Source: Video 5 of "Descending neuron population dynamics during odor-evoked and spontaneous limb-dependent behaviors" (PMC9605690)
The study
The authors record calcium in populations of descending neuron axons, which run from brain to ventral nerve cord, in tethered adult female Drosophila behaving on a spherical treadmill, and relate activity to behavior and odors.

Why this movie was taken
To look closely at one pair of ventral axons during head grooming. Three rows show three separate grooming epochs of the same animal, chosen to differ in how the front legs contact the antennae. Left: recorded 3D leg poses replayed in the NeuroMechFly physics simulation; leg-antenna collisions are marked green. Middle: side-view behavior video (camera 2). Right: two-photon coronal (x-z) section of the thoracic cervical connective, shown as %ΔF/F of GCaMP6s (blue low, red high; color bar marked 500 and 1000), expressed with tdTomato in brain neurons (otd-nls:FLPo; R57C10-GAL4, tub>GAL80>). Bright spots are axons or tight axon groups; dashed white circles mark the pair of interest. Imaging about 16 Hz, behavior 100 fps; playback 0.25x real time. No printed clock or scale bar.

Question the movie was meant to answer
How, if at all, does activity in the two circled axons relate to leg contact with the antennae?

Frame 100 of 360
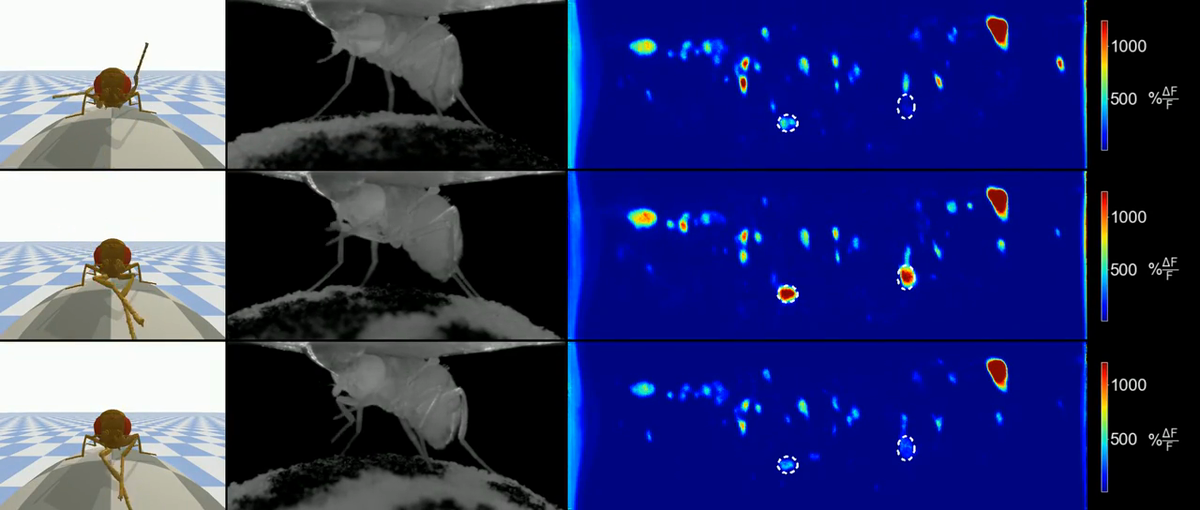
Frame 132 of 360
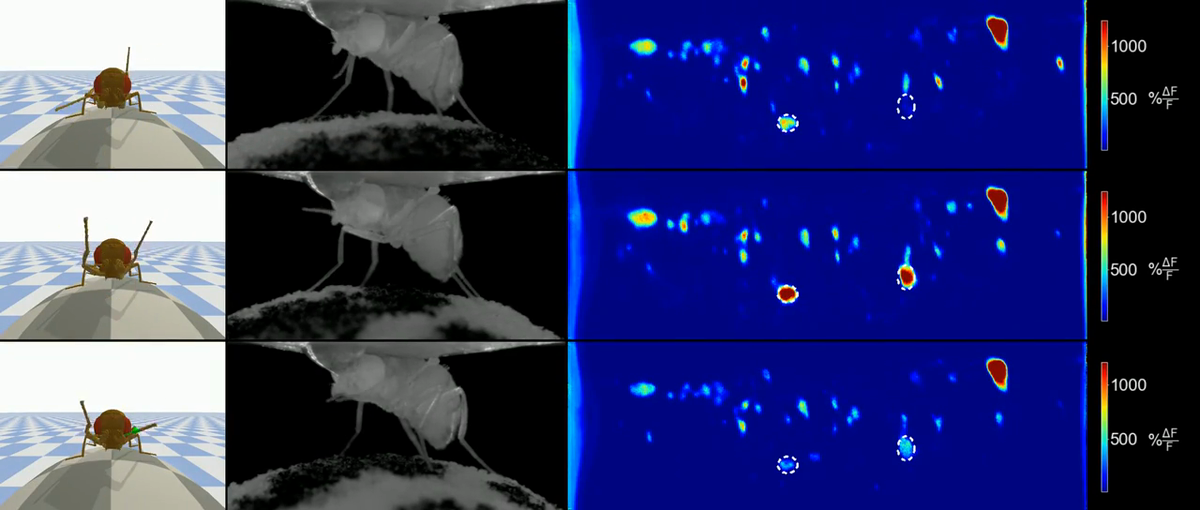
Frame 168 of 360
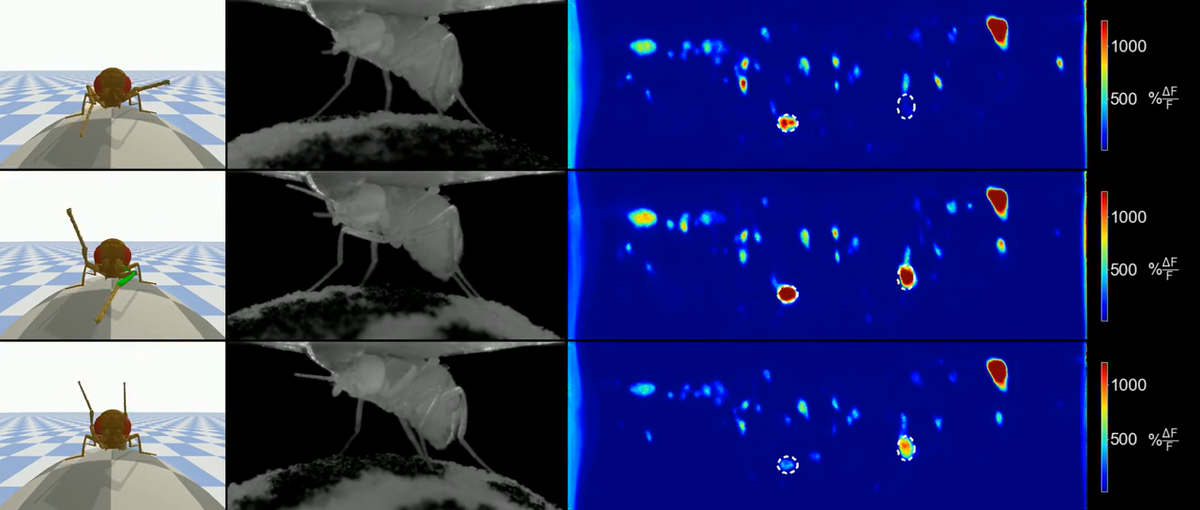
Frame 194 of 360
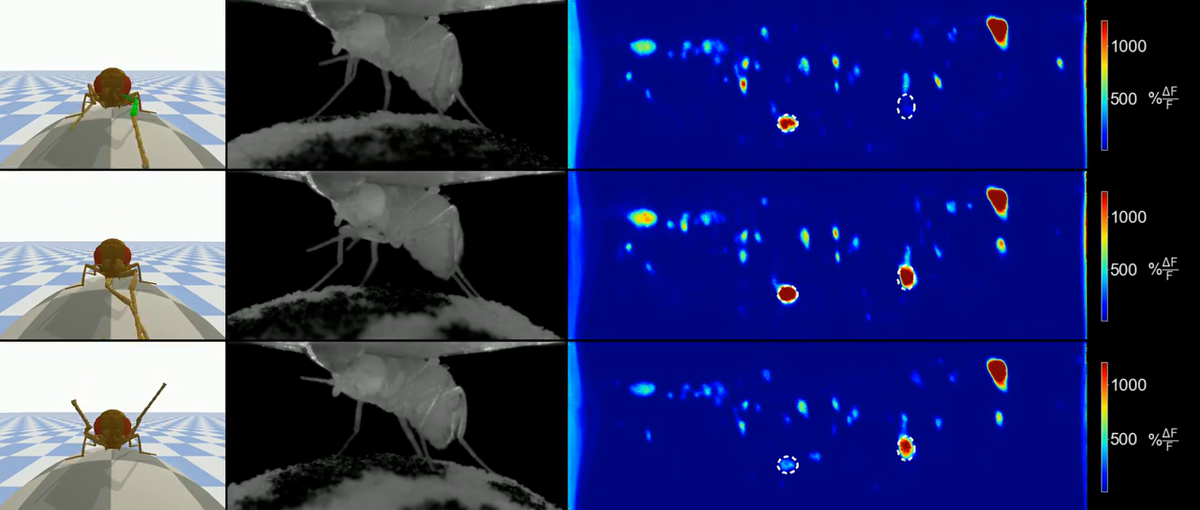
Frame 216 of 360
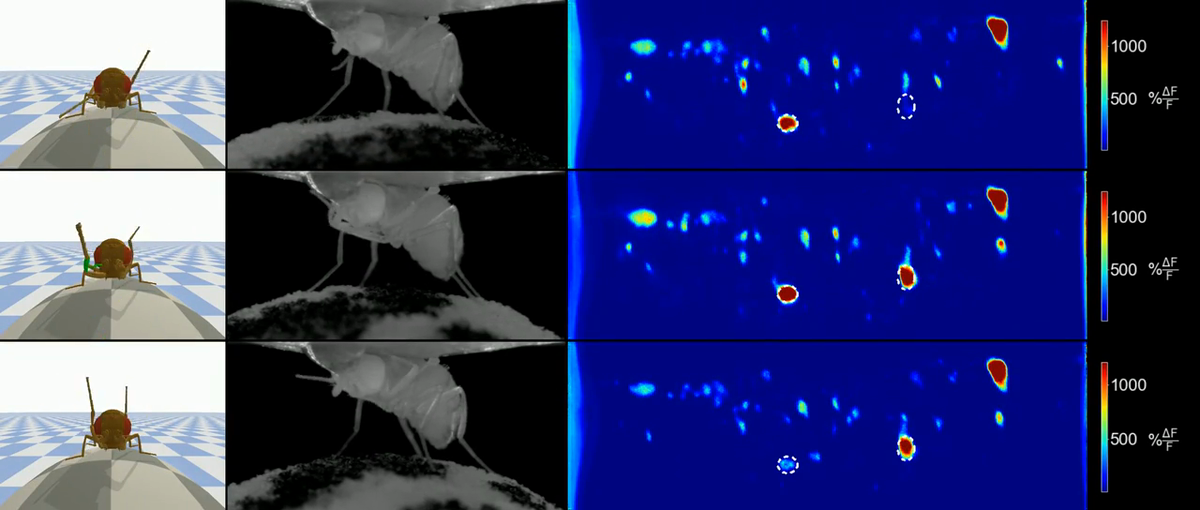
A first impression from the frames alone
Each axon of the ventral pair is recruited alone, with repeated contact on a different side of the head. Seen: in the first epoch only the more ventral axon climbs to the top of the scale, with contact flagged repeatedly on one side. In the third only the more dorsal axon does, with contact mainly on the opposite side. In the second both rise with bilateral contact. The partner stays near baseline or faintly raised each time. Inference: the pair looks like left-right counterparts carrying antenna-specific touch or deflection, or one-sided grooming drive, not one shared grooming command. Three epochs from one fly, with touch confounded with asymmetric strokes, leave the cause open.

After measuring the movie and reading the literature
Touching one antenna lights one axon
In three grooming bouts of one fly, one large neck axon, or its partner, or both lit up to match the antenna being touched; the authors made this movie to show that and explain it as antennal touch sensing.

What cannot be tested here comes first. Showing that touch on one antenna drives one axon needs single-antenna deflection in a still fly, or grooming with immobilised antennae. The paper text and figures I read have neither.

The observation is real. In three of three epochs, all from one fly and chosen by the authors, the axon or axons that climb match the side with most simulated contact. In epoch 1 one axon goes from the bottom to the top of the colour scale while its partner stays flat, with 60 collision frames on one side and none on the other. In epoch 3 the other axon climbs, with 28 frames against 14. In epoch 2 both climb together, with 57 and 64. Reference axons do not follow this pattern, so it is not drift or display gain. The pair is separated mainly left to right, not top to bottom.

One-sided recruitment also appears in Video 1. Over four grooming bouts the left axon rises each time, while its partner rises strongly once, weakly twice and once not at all. Contact side is not shown there, and right alone was never seen. The averaged movies cannot test asymmetry, but a ventral pair brightens during grooming in five of five flies.

Three measurements weaken a simple contact reading. In epoch 3 the quiet axon had 14 contact frames on its own side and rose only 24 index units; the same axon in epoch 1 rose 74 after as many. The recruited axons also start rising before their first flagged contact in epochs 1 and 3. And the correlation with contact is not side-specific, because all curves rise slowly. The first may reflect false contacts in a simulated fly with fixed head and antennae. The second cannot be read as a lead, because the displayed images were denoised using 30 frames on either side.

The paper reports all of the main finding. The Video 5 legend names the rows left, both and right, and Figure 5 plots the asymmetry. The authors tested the motor alternative: puffs at the antennae raise activity in both axons of a sparse driver line when grooming and leg-rubbing trials are excluded. That supports antennal sensing but not side specificity. The cells resemble DNx01, later classed as sensory.

Verdict: confirmed, and already published with the same explanation. Side-matched recruitment is seen; contact as its cause, and one antenna per axon, are inferred. The only additions are caveats about the collision proxy and timing. Interest is low.

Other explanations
1. One-sided grooming drive or efference copy, alone or mixed with touch (about 12%). For: stroke side and contact side are confounded; own-side collisions in epoch 3 failed to recruit; early rise. Against: puff responses without grooming or leg rubbing; cell bodies outside the brain; the early rise lies inside the denoising window.
2. One shared grooming command (about 1%). For: both bright in averages, 5 of 5 flies. Against: partner at 5-13 while the other reaches 253; left alone in one bout of Video 1.
3. Display, drift or bleaching artefact (about 1%). Against: reference axons. Denoising can smear timing; it is unlikely to explain a side difference (inference).
4. Leg proprioception (about 1%). Against: puff responses; weak during walking.

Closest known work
PMC9605690 (opened): the same movie, finding and interpretation. Nothing is left as a new finding; my only additions are the caveats in a check and the count in Video 1.
PMC12222017 (opened at passages): DNx01 is a sensory descending neuron responding to mechanosensory stimuli on the antenna; no grooming imaging in the passages read.
PMC6019073 (opened at a passage): names DNx neurons as having cell bodies outside the brain; anatomy only there.
PMC4599031 (opened at passages): antennal grooming circuit with aDN, a different descending class downstream of Johnston's organ.
PMC7652415 (not opened; listing): Johnston's organ subpopulations that elicit antennal grooming.

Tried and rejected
Display gain, drift or bleaching: rejected by reference axons. Kernel correlation as proof of side specificity: rejected, not specific. Signal per own-side contact: came out against a simple contact count. Pre-contact rise as a motor signal: undecidable; legs are at the head by frame 66, simulated legs jump (frame 44) and denoising spans the interval. One-sided recruitment in averaged Videos 2-4: not testable. Contact side in Video 1: not shown.

